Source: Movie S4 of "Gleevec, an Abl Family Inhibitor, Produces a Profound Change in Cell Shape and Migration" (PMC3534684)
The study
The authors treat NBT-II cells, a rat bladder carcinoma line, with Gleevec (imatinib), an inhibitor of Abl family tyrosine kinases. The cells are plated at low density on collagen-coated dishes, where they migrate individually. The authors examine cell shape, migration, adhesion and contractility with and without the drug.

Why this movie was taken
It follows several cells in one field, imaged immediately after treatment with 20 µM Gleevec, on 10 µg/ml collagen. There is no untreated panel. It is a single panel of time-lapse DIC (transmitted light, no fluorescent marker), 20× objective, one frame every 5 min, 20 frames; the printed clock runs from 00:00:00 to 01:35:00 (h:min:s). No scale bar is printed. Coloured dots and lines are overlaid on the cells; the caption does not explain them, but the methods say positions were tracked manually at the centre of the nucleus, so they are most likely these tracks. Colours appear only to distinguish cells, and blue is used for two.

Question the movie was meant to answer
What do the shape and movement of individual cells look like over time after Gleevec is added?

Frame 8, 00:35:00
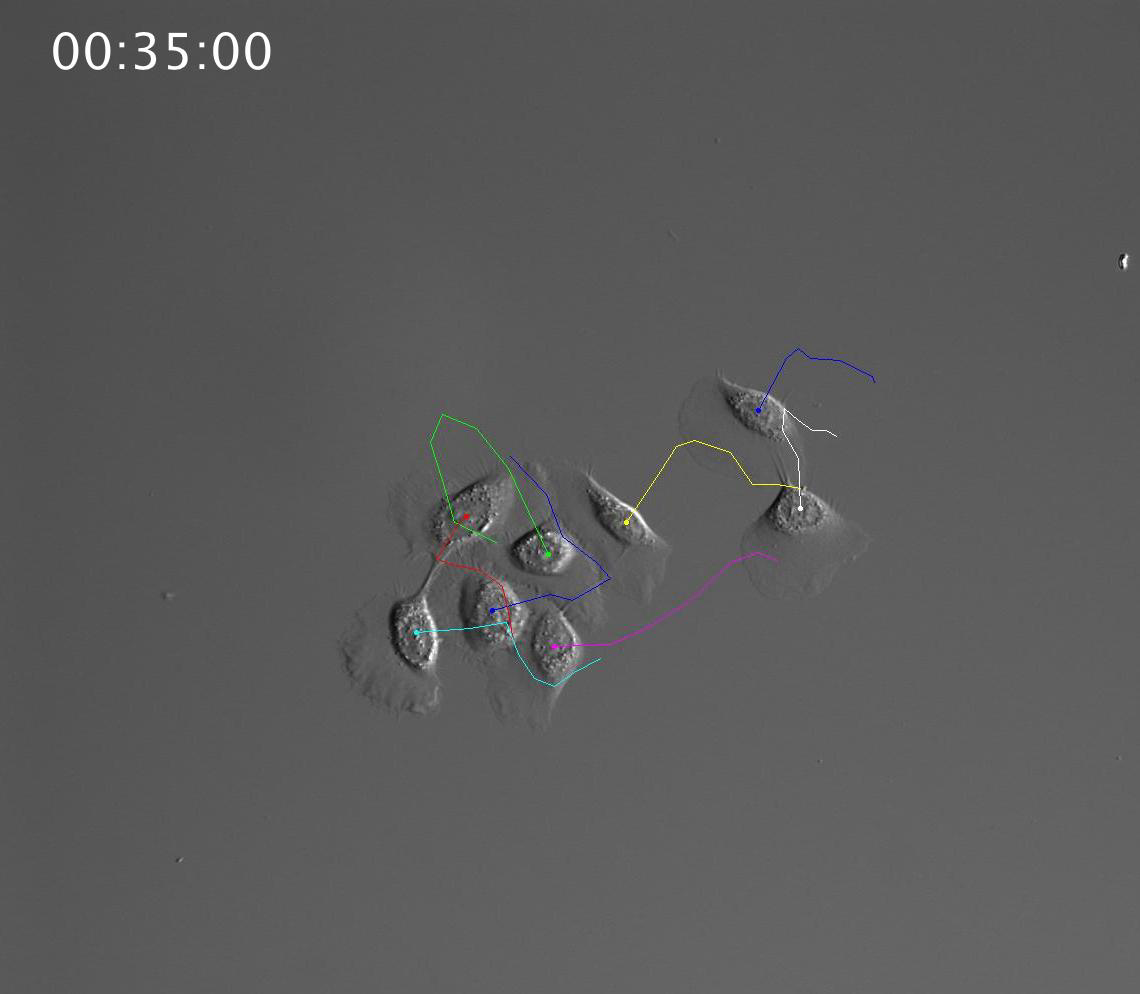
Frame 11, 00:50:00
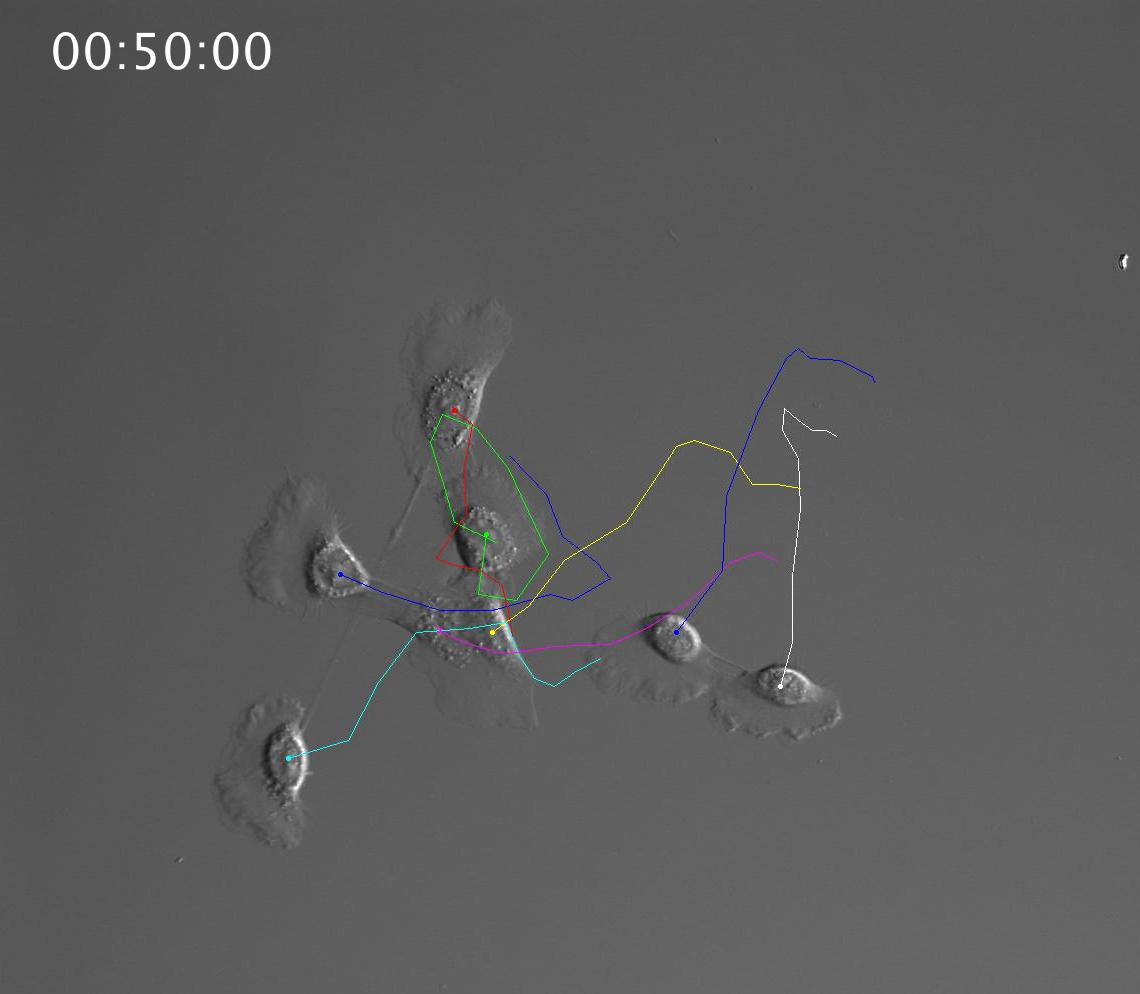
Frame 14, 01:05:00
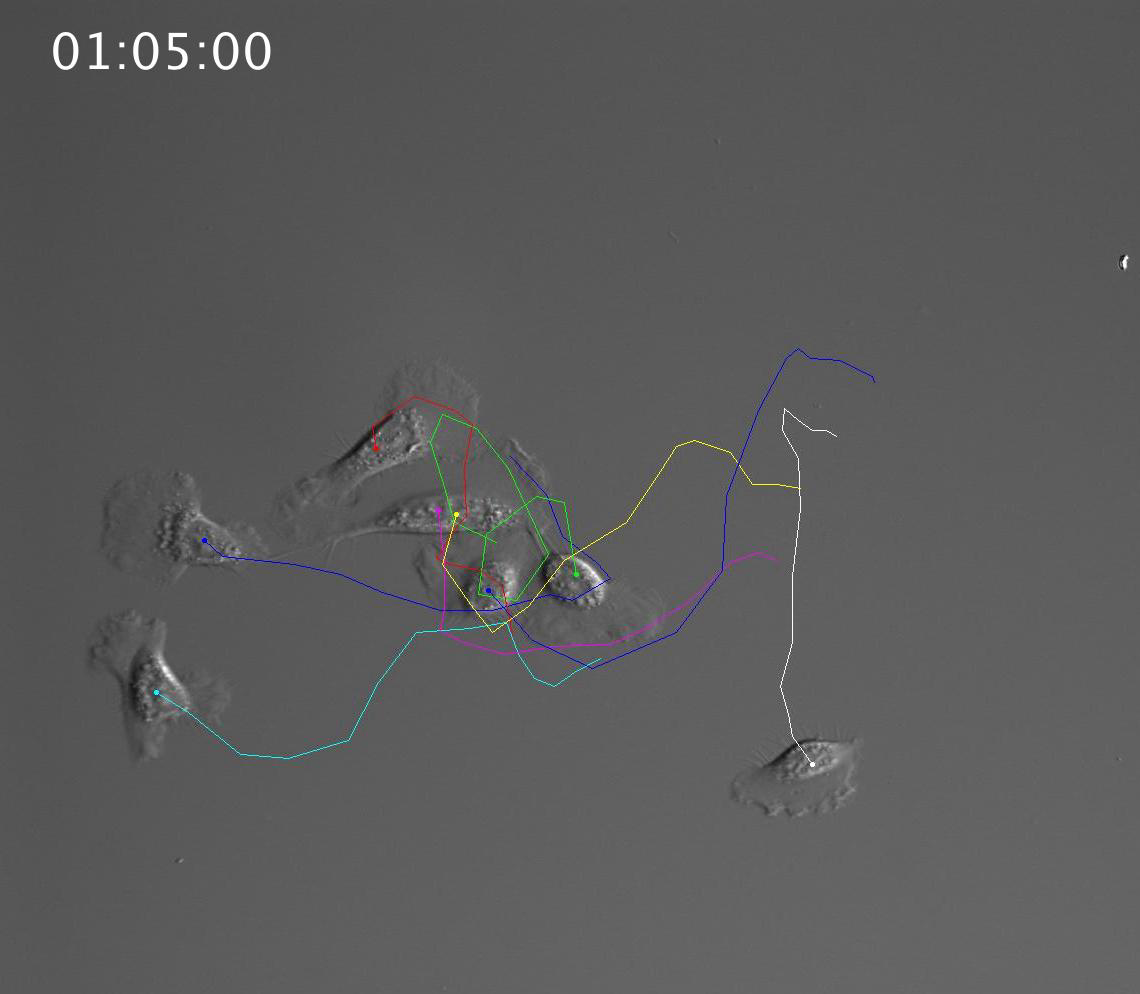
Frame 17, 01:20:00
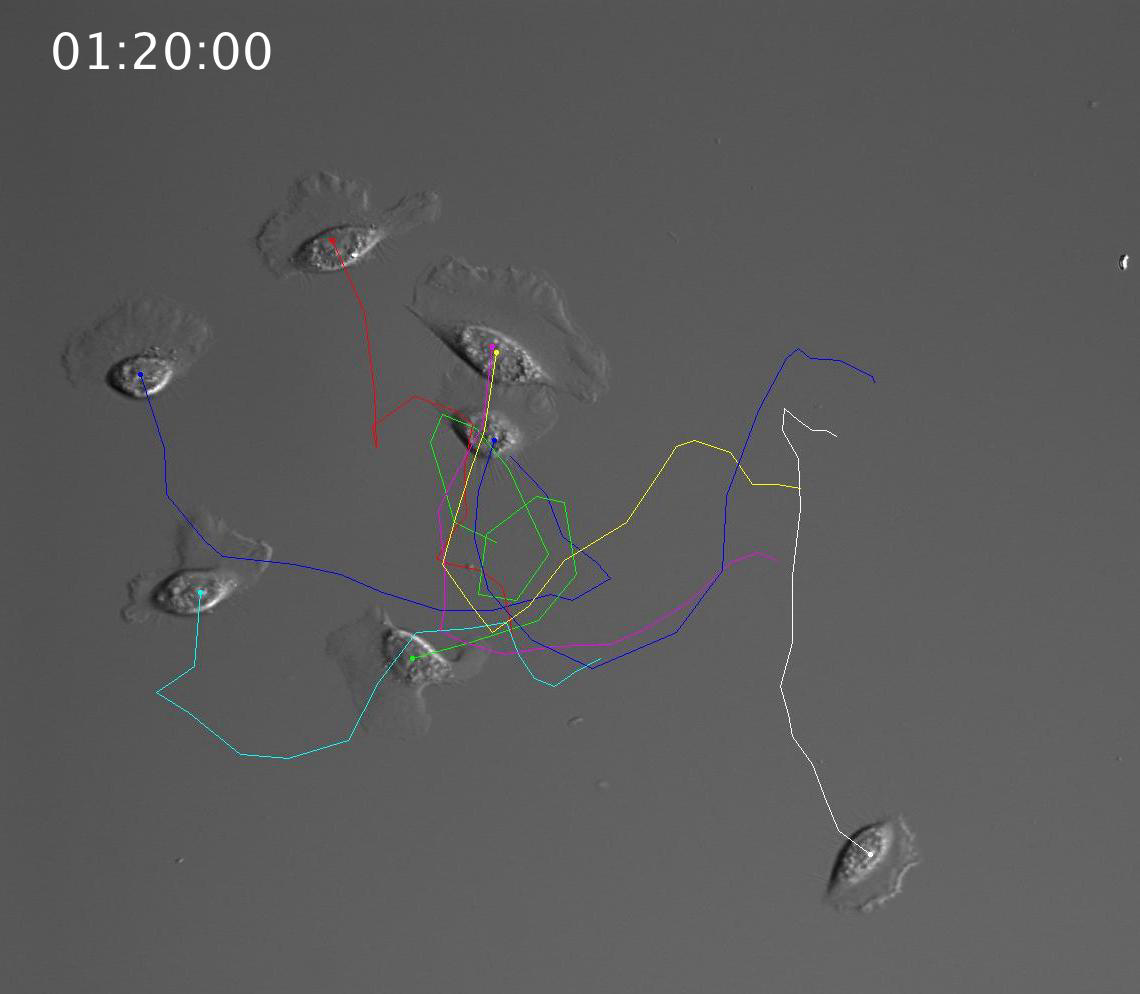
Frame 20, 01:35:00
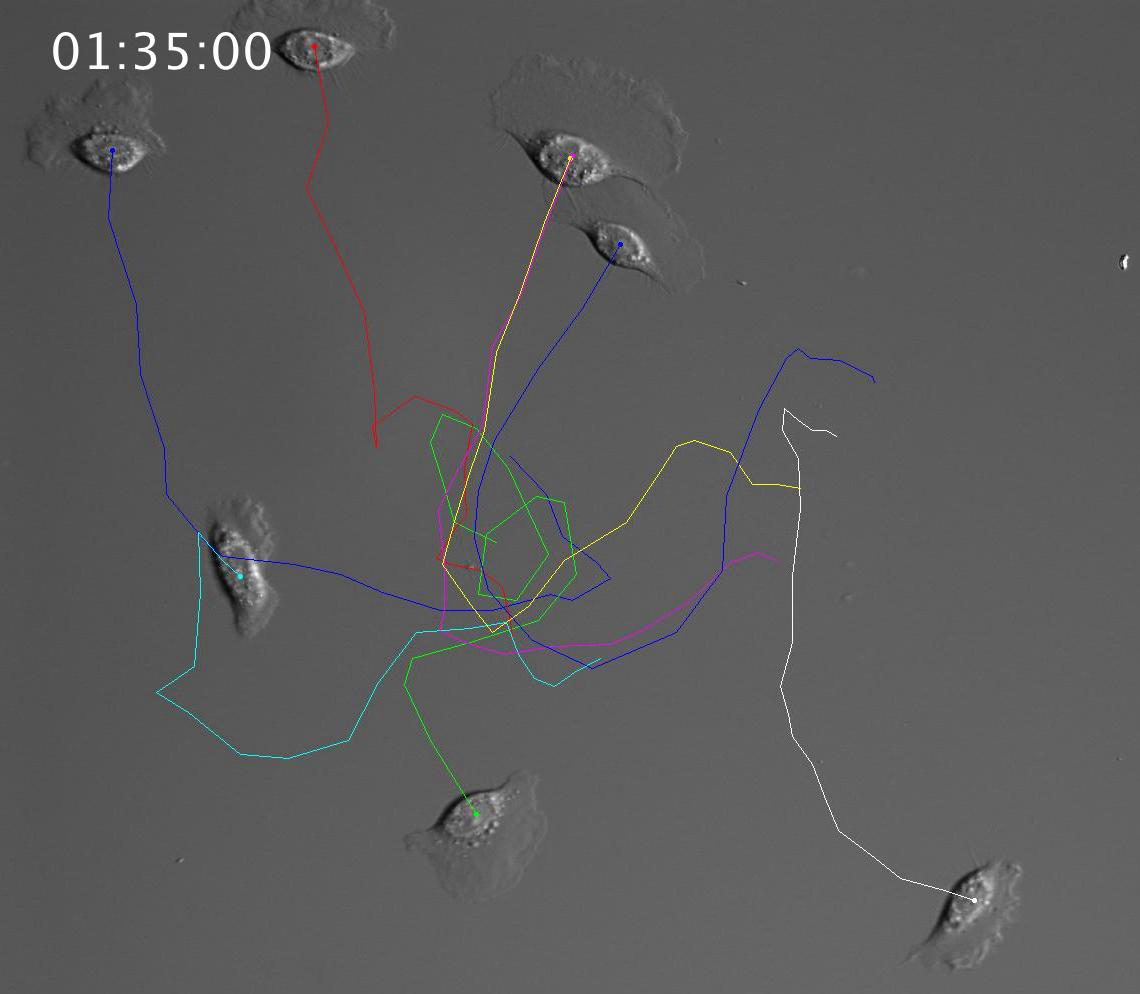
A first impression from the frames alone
Two cells become one crescent with a single oversized lamella and no traceable border. Seen in frames: the cells overlap at 50-55 min, form a shared spindle with two nuclear regions at 60-70 min, and by 75 min are one body with one broad front, staying so to the end. Their larger front does not make them clearly faster than the single-cell crescents nearby. Inference: fusion, engulfment, stacking or very tight adhesion could all look like this in DIC. If two cells share one front, the mechanism that selects one dominant lamella is acting across a cell boundary, or the boundary is gone. The coincident tracking points do not settle it.

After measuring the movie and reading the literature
Two drug-treated cells become one double-sized crescent
In a film of bladder cancer cells given imatinib, one pair of neighbours that had pulled apart on a thin thread meet again and end up as one crescent-shaped body with nearly twice the usual spread area and a single front, although the film cannot show whether their membranes joined.

What cannot be tested comes first: this transmitted-light film has no membrane, cytoplasm or nuclear label, no focus stack and no untreated multi-cell partner, and it ends 40 min after the merger. The claim rests on one pair out of eight cells.

Eight rat bladder carcinoma cells are filmed after Gleevec. Two, tracked in yellow and magenta, begin side by side in a chain. As they spread and move apart, their contact narrows to a waist and then to one taut thread with a bright knob, visible to frame 7 but not in frame 8. They meet again in a crowd at frames 10-11. From frame 12 only seven bodies can be counted, with no exit or death seen. The authors' two tracks close from 90 to 4 px and then stay together.

The resulting body spreads over 1.8-1.9 times the mean area of single treated cells, more than 6 of 6 in frame 19 and 3 of 3 in frame 17, and its lamella is about doubled. Other measures are weaker: the thick body is only 1.33-1.37 times larger, one single cell exceeds it, and granule texture is only 1.2-1.3 times larger. At frames 14-15 the body is a long spindle with opposite protrusions; by frame 16 it has one broad front. It travels 71 px per frame, against 68 and 76 for two single crescents and 43 for a third. So the size, single front and lack of a speed gain hold. The 'two nuclear regions' do not: only two granule clusters are visible and painted tracks hide the rest.

By eye no internal border is seen from frame 13, although the next cell's outline is visible where it overlaps this body. I put true coalescence at 0.50, tight adhesion or stacking at 0.40, and engulfment or error at 0.10. If it is coalescence, the cause is untested. Fresh fusion is slightly favoured over regression of a division bridge because the thread had vanished, and similar threads in other pairs did not lead to merging.

The paper uses the movie for speed, persistence and a big lamella; the figures tied to it, and three others opened, show no merging. Of three other movies opened, only S3 has two cells, and they stay distinct. Binucleation by bridge regression after replating and bridge rupture by traction are known; rare tumour cell fusion is known from abstracts. What remains new is one example of a single front at doubled area and ordinary speed. Labelled membranes and nuclei, with untreated controls, would decide it.

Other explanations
(1) Two intact cells tightly adhered or stacked and moving as one, about 0.40. For: crowding and overlap in frames 9-11; resolution too low to exclude a membrane; only 40 min of follow-up. Against: visible double outlines where blue2 overlaps the same body; one smooth margin on a doubled lamella; no slip or separation seen during stretching and turning. The small rise in thick-body area does not discriminate, since stacking also gives a compact body. (2) Engulfment, about 0.05. For: one lost outline, modest body growth. Against: no inner round cell or vacuole ring seen; a doubled lamella is not expected from one host. (3) Counting or tracking mistake, about 0.03. For: counted by eye, 5 min gaps. Against: all seven other-or-merged bodies can be followed through frames 10-12 and the area nearly doubles. (4) One widely spread single cell, about 0.02. For: Fig. S1 single cells spread 1.6-2.6x, and the merged footprint/body ratio (16,333/3,477 = 4.7) matches the paper's treated single-cell mean of about 4.6 in Fig. 2A. Against: the count, and 3.4 SD above six simultaneous single cells.

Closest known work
Nearest opened: PMC6702736, fibroblasts held in suspension with a stalled division bridge; after re-adhesion most pull apart by traction, some become binucleate by furrow regression. Same: tethered pair after replating, possible outcome one binucleate cell. Differs: induced arrest, markers, fibroblasts, no Abl drug, no front analysis. PMC5823655 (opened): late bridges usually rupture under migration traction rather than regress; this fits the thread vanishing by frame 8 and speaks against regression. Abstracts only: PMC8198754 and PMC6406489 (spontaneous fusion of breast cancer and stromal cells, rare); PMC2669054 (multinucleate sarcoma cells, live imaging); PMC5125678 (Src-dependent cytokinesis failure in hepatocytes). What is left as new: one unlabelled example in which a probable merger of two imatinib-treated carcinoma cells gives one front of doubled area at unchanged speed. In 10 searches of open papers I found no report of imatinib with merging of migrating carcinoma cells, or of NBT-II fusion; this is weak evidence of absence. Multinucleate fish keratocytes with one front are a lead from memory, not found.

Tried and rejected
Automatic texture segmentation failed: trails and tracks were picked up and neighbours joined, so areas were drawn by hand. First script failed for a missing library. Automatic dot detection missed the yellow and many other dots. Granule-texture sum as a content measure gave only 1.2-1.3x and varied too much among single cells to decide. Local-contrast images to count nuclei were inconclusive because filled overlay covers the centre. The thread is not specific to sisters: white-blue2 and red-cyan show similar ties. An edge statistic for the missing border was not made.

